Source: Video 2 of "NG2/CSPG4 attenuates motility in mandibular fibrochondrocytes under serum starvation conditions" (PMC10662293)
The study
The authors ask what NG2/CSPG4, a transmembrane proteoglycan that binds collagen VI, does in the migration of jaw-joint cartilage cells. They compare primary cells from control and NG2/CSPG4 knockout mice, with serum or under serum starvation.

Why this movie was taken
It is the control genotype in serum-supplemented medium, one of four conditions filmed. Primary cells from the mandibular condylar cartilage of 10–14-day-old C57BL/6J mice were grown in a culture insert; removing it leaves a cell-free gap between two cell sheets. Single panel, phase contrast, no fluorescent marker. Imaged every 15 min for 24 h at 37°C; no clock or scale bar in the frames shown. Mitomycin C, which suppresses proliferation, was used in some experiments; probably not here, but this is unsure.

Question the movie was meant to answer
What do control cells do at the edges of a cell-free gap over 24 h with serum, for comparison with knockout cells and with serum starvation?

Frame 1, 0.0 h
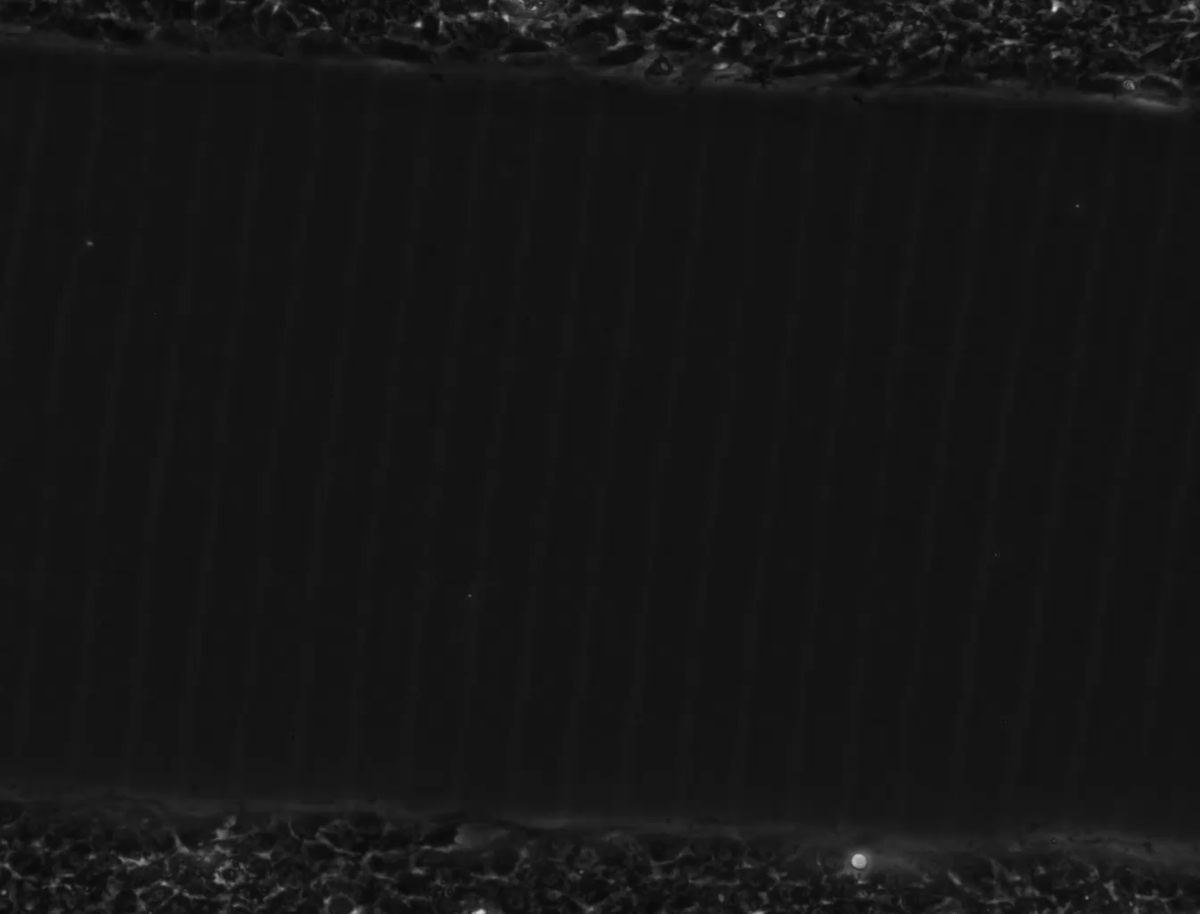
Two sheets of mandibular fibrochondrocytes, the matrix-making cells of the jaw-joint condyle, face each other across a gap that the culture insert kept cell-free. Removing the insert spares the edge cells the crushing and debris of a scratch, so what probably starts movement is loss of neighbours on one side. In other mesenchymal cells, Rac-driven actin assembly then pushes a lamellipodium into the open space, integrin adhesions grip the matrix, and myosin contraction pulls the rear along, while serum growth factors and adhesive proteins promote both spreading and motility. These control cells carry the NG2/CSPG4 gene; in other cell types the proteoglycan links matrix such as collagen VI to integrin and Rho-family signalling. The film therefore sets the baseline for judging the knockout and serum starvation.

At this moment the cells have not begun to invade. Both sheets are densely packed, with small, phase-bright-bordered cells up to nearly straight margins, and no cell body or clear protrusion extends into the gap; its faint, regular stripes are more likely an imaging pattern than matrix fibres. One round, bright cell at a margin could be dividing, dying or loosely attached. Advance may later mix migration with proliferation, since mitomycin was probably not used.

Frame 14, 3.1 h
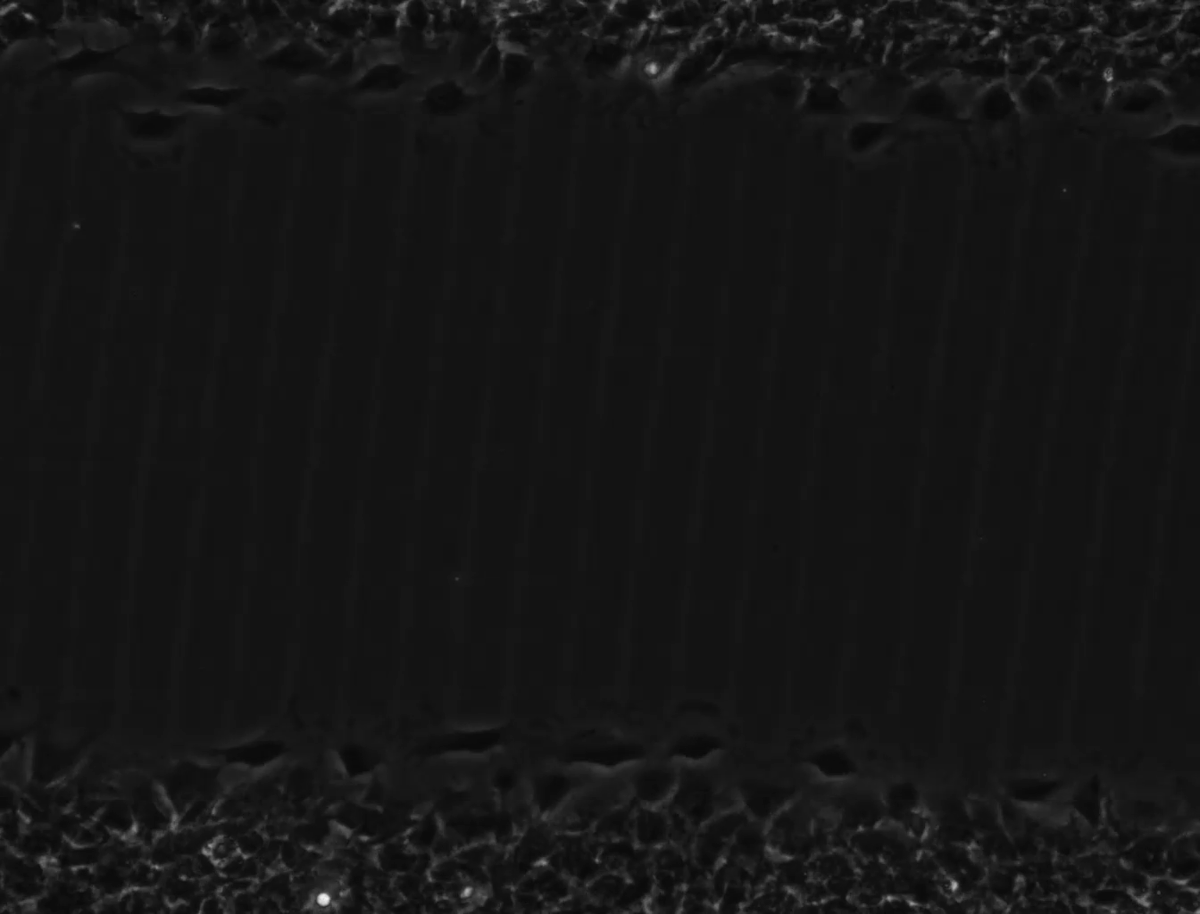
The edge fibrochondrocytes have switched from packed to spreading and crawling, and both sheets now advance into the gap. The first cells flatten at the margins within about half an hour, and by 1 to 1.5 h many have done so. Such quick onset suggests motility machinery already in place rather than new cell production, since few cells could divide in 3 h. The whole field drifts slightly, but the margins move toward each other, so the advance is real.

Many leading cell bodies lie lengthwise along the margin behind a thin, broad skirt facing the gap, as expected of lamellipodia, probably driven by Rac and branched actin. Behind them, cells loosen and broaden, probably because the leaders free space or pull on them. The front is uneven, with the middle of one sheet lagging, yet no cell has left its sheet entirely. The round, bright cell at the margin fades after 1.4 h with no clear daughter pair, so its fate stays open.

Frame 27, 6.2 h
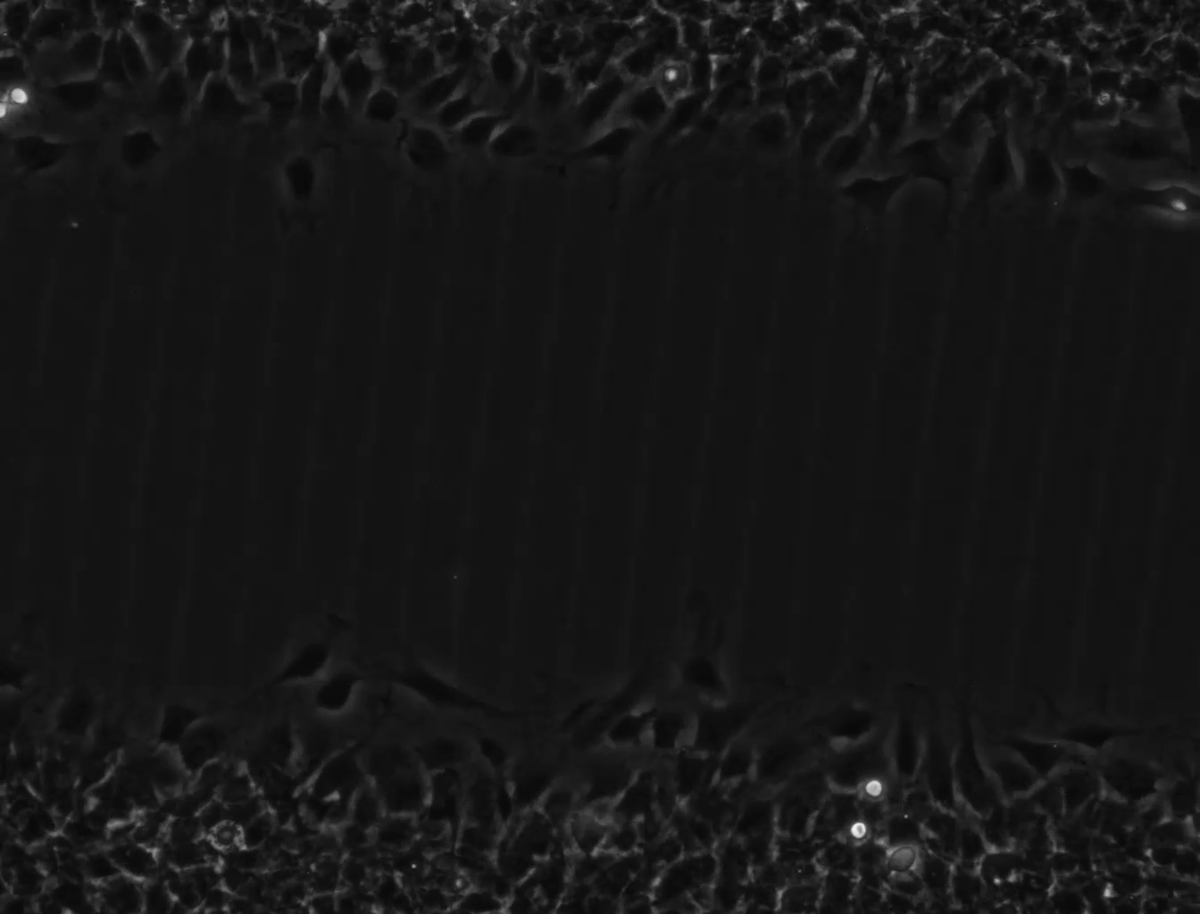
Both sheets keep crawling inward, and the migration now reaches further back than the first row. The leading fibrochondrocytes move about a cell length in 3 h, steadily rather than in a burst, while specks on the substrate stay put, so this is real advance.

Several cells have also turned. Some that lay along the margin now point into the gap, and one leader in the lower sheet keeps its protrusion ahead of the cell body throughout, lengthening it as the body follows. That persistence fits stable front-rear polarity, probably Rac-driven actin at the front and myosin contraction behind. Cells several rows back have loosened, and some have elongated toward the gap, either pulled through contacts or moving into freed space.

The fibrochondrocytes have also begun to divide. One lower-sheet cell is round at 5.0 h, lobed at 5.3 h and flat by 5.5 h; another rounds at 5.8 h, cleaves at 6.0 h and is flat by 6.2 h, and an upper-sheet cell is round, then two-lobed, by 6.2 h. This makes an effective mitomycin block unlikely. Two compact, very bright cells that appear in the lower sheet around 4 h behave differently: one starts elongated and rounds up, and both then persist, so dying or loosely attached cells are likelier.

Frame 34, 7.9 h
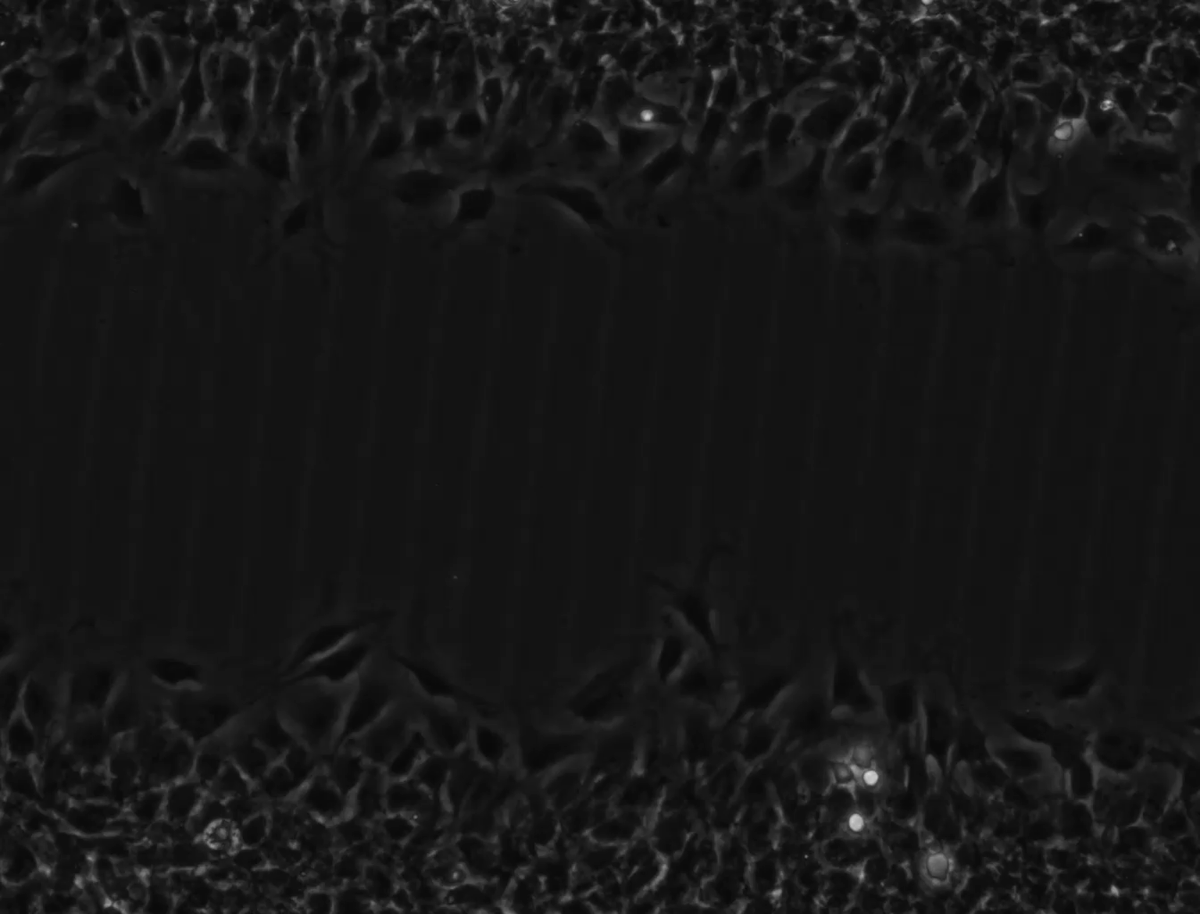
The fibrochondrocytes keep closing the gap as a connected front, but the leading cells do not move steadily. The most advanced leader in the lower sheet crawls forward until about 7.2 h and draws nearly clear of its neighbours. It then stretches, keeps a narrow tail and nearly stalls as its front splits into two thin processes. Competing protrusions probably divide actin assembly and traction between two directions, while the tail may still be held by adhesions. This tempers my earlier reading of stable polarity.

A cell behind it keeps climbing during the stall and is alongside its tail by 7.9 h, so followers can advance without being pulled by a moving leader. Cells along the opposing margin also continue inward, many reorienting.

Division continues behind both fronts. A lower-sheet cell is lobed at 6.5 h and flattens within about half an hour, while an upper-sheet cell near the margin rounds at 7.0 h, shows two lobes at 7.2 h and has respread by 7.7 h. Beside the two compact bright cells, a swollen round cell at 7.7 h becomes a lobed cluster at 7.9 h, probably in late mitosis. The compact pair stays rounded without dividing, far longer than these mitoses, so dying or loosely attached cells remain likelier.

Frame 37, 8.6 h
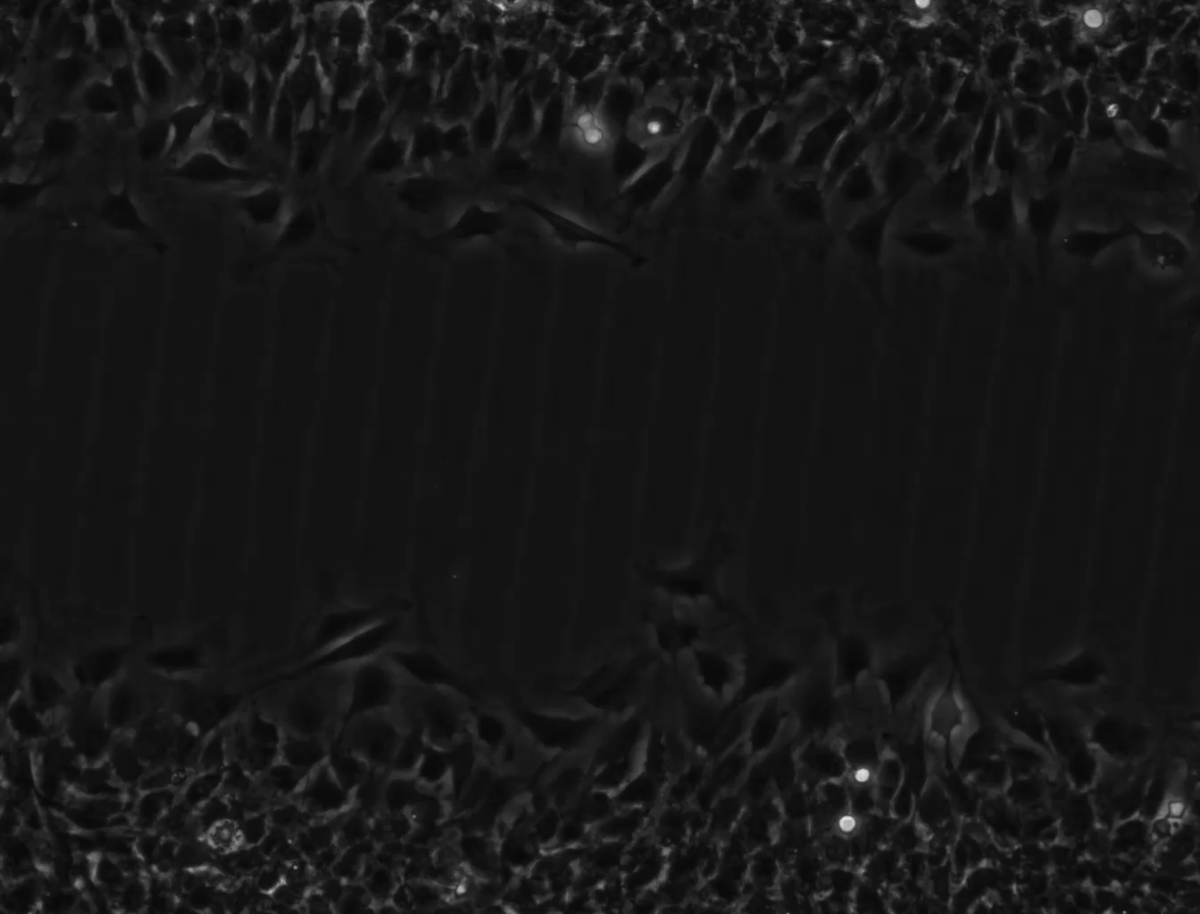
The fibrochondrocytes divide more often as they migrate. In the lower sheet, a rounded cell with a pale interior becomes a lobed bright group by 8.2 h and has flattened away by 8.4 h. Two more, one in each sheet, are round at 8.4 h and cleft into paired lobes by 8.6 h. This fits mitotic rounding, cytokinesis and respreading, and further argues against an effective mitomycin block. The lobed cluster of 7.9 h disappears by 8.2 h where spread cells now lie, supporting a division there. The two compact, very bright cells still do not divide.

The stalled leader advances again. Between 8.2 and 8.4 h its tail shortens and its body swings crosswise behind the forked front, as if rear adhesions let go and contraction drew the body forward. Its follower moves up close behind. Near the same margin, another cell contracts into a bright spindle by 8.6 h but keeps a thin process toward the gap, perhaps rounding for mitosis.

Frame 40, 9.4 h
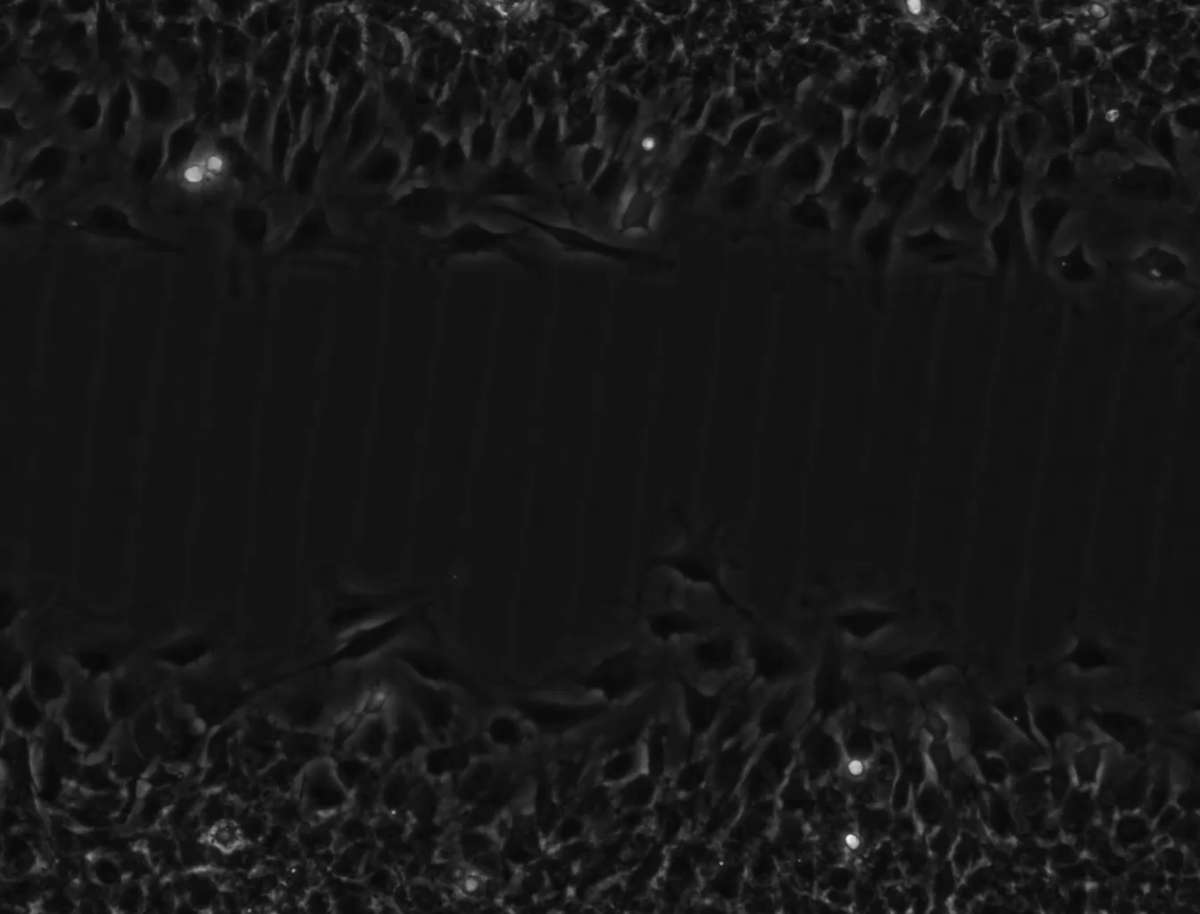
Cell division now runs alongside crawling just behind both fronts, and the spindle-shaped fibrochondrocyte was indeed entering mitosis. It is round at 8.9 h, cleft at 9.1 h and flattened among its neighbours by 9.4 h. Another lower-sheet cell rounds and shows a flattening pair by 9.4 h, while an upper-sheet cell goes from spread to two lobes. Rounding probably reflects loosened adhesions and a tensed actomyosin cortex, so dividing cells briefly give up traction before their daughters reattach. After only 9 h, many of these cells were probably already in the cycle when the gap opened, with serum supporting their progress.

Migration continues, but slowly and unevenly. The forked leader creeps forward and again trails a thin tail, so its release was only partial. Farther along that margin, a cell moves to the front and turns crosswise. Daughters add cells behind the edge, but the modest advance still looks driven mainly by crawling.

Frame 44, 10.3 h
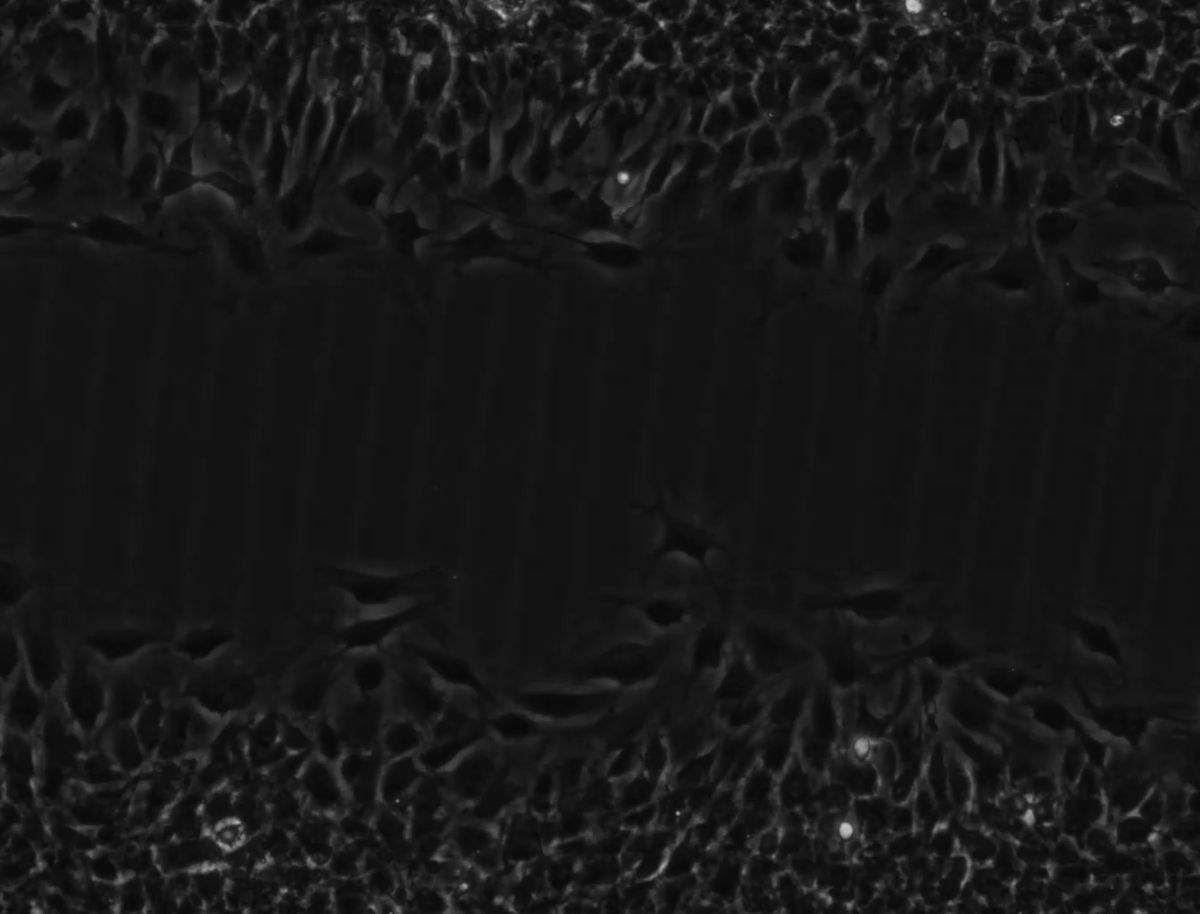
Both sheets keep creeping inward while division continues behind the fronts, and the followers' movement can now be read. Compact, bright cells that never divide act as accidental tracers: those nearest each margin shift toward the gap, while deeper ones move less or hardly at all, and a speck on the substrate stays put. So movement fades with distance from the edge, as expected if space or pull passes backward from the leaders.

The lobed pair in the upper sheet respreads within about 40 min. Another upper-sheet cell near the margin brightens and rounds at 9.6 h, is lobed by 9.8 h and then flattens; a lower-sheet cell follows a similar course. These quick cycles probably cost the sheets little traction.

The forked leader advances modestly, becomes star-shaped and still trails its tail, so it probably keeps several competing protrusions. Another lower-sheet leader stretches along the margin while still edging forward, so body orientation alone does not predict direction.

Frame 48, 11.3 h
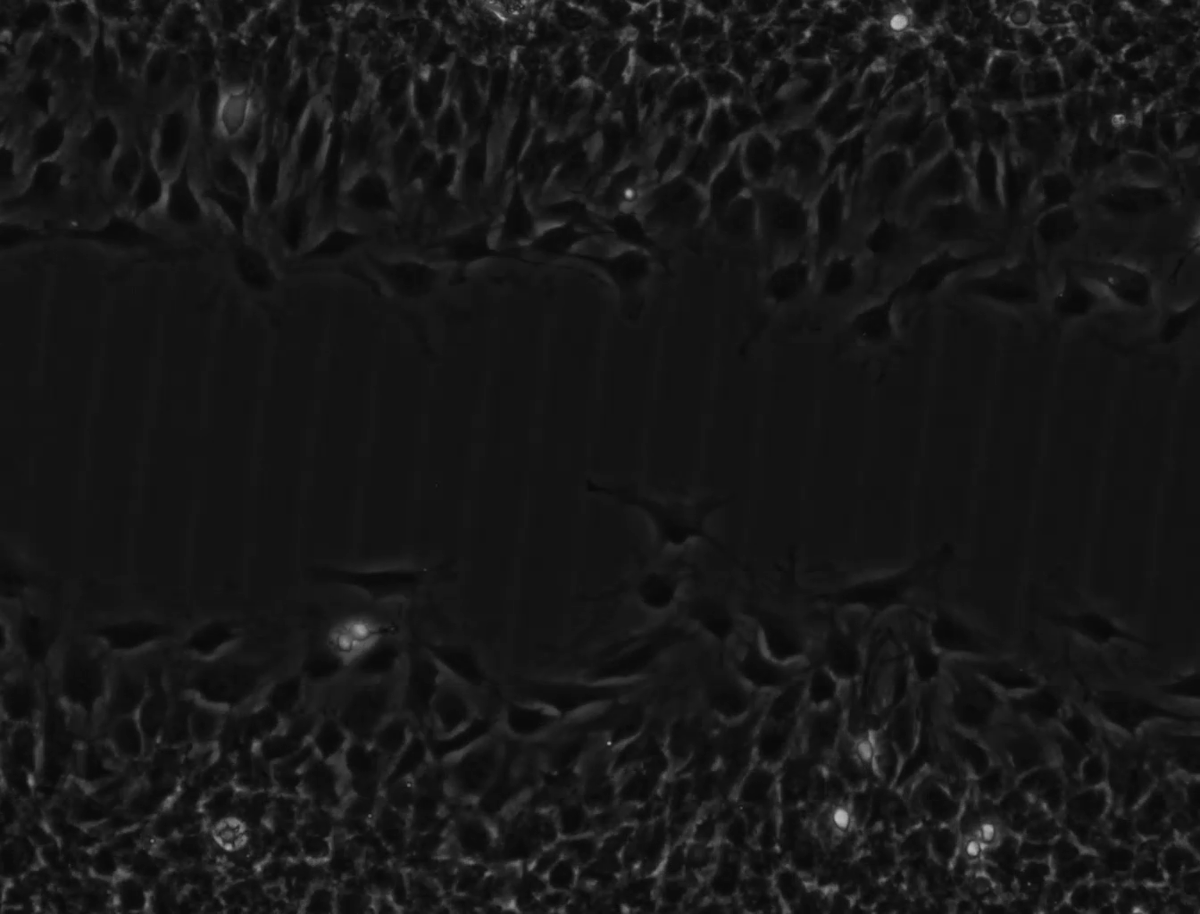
Division has reached the edge of the lower sheet. The fibrochondrocyte just behind one leader stretches along the margin, rounds by 11.0 h and is lobed by 11.3 h, probably in late mitosis. Its leader thins but creeps forward without it, so edge advance there does not depend on that follower pushing. A deeper cell rounds and respreads within about 45 min, while an upper-sheet cell is still rounded at 11.3 h.

The forked leader puts its growth into one arm. That process lengthens quickly until about 11.0 h while the body barely moves, probably because actin-driven extension is outpacing adhesion release and contraction at the rear. Its follower closes in. In the upper sheet, one cell protrudes by 10.6 h and its body then follows, whereas a margin-aligned neighbour turns into the gap behind a broad, curved lamella.

A compact bright cell deep in the upper sheet shifts as far as one near the edge, weakening my distance gradient; such cells may be loosely attached and imperfect tracers.

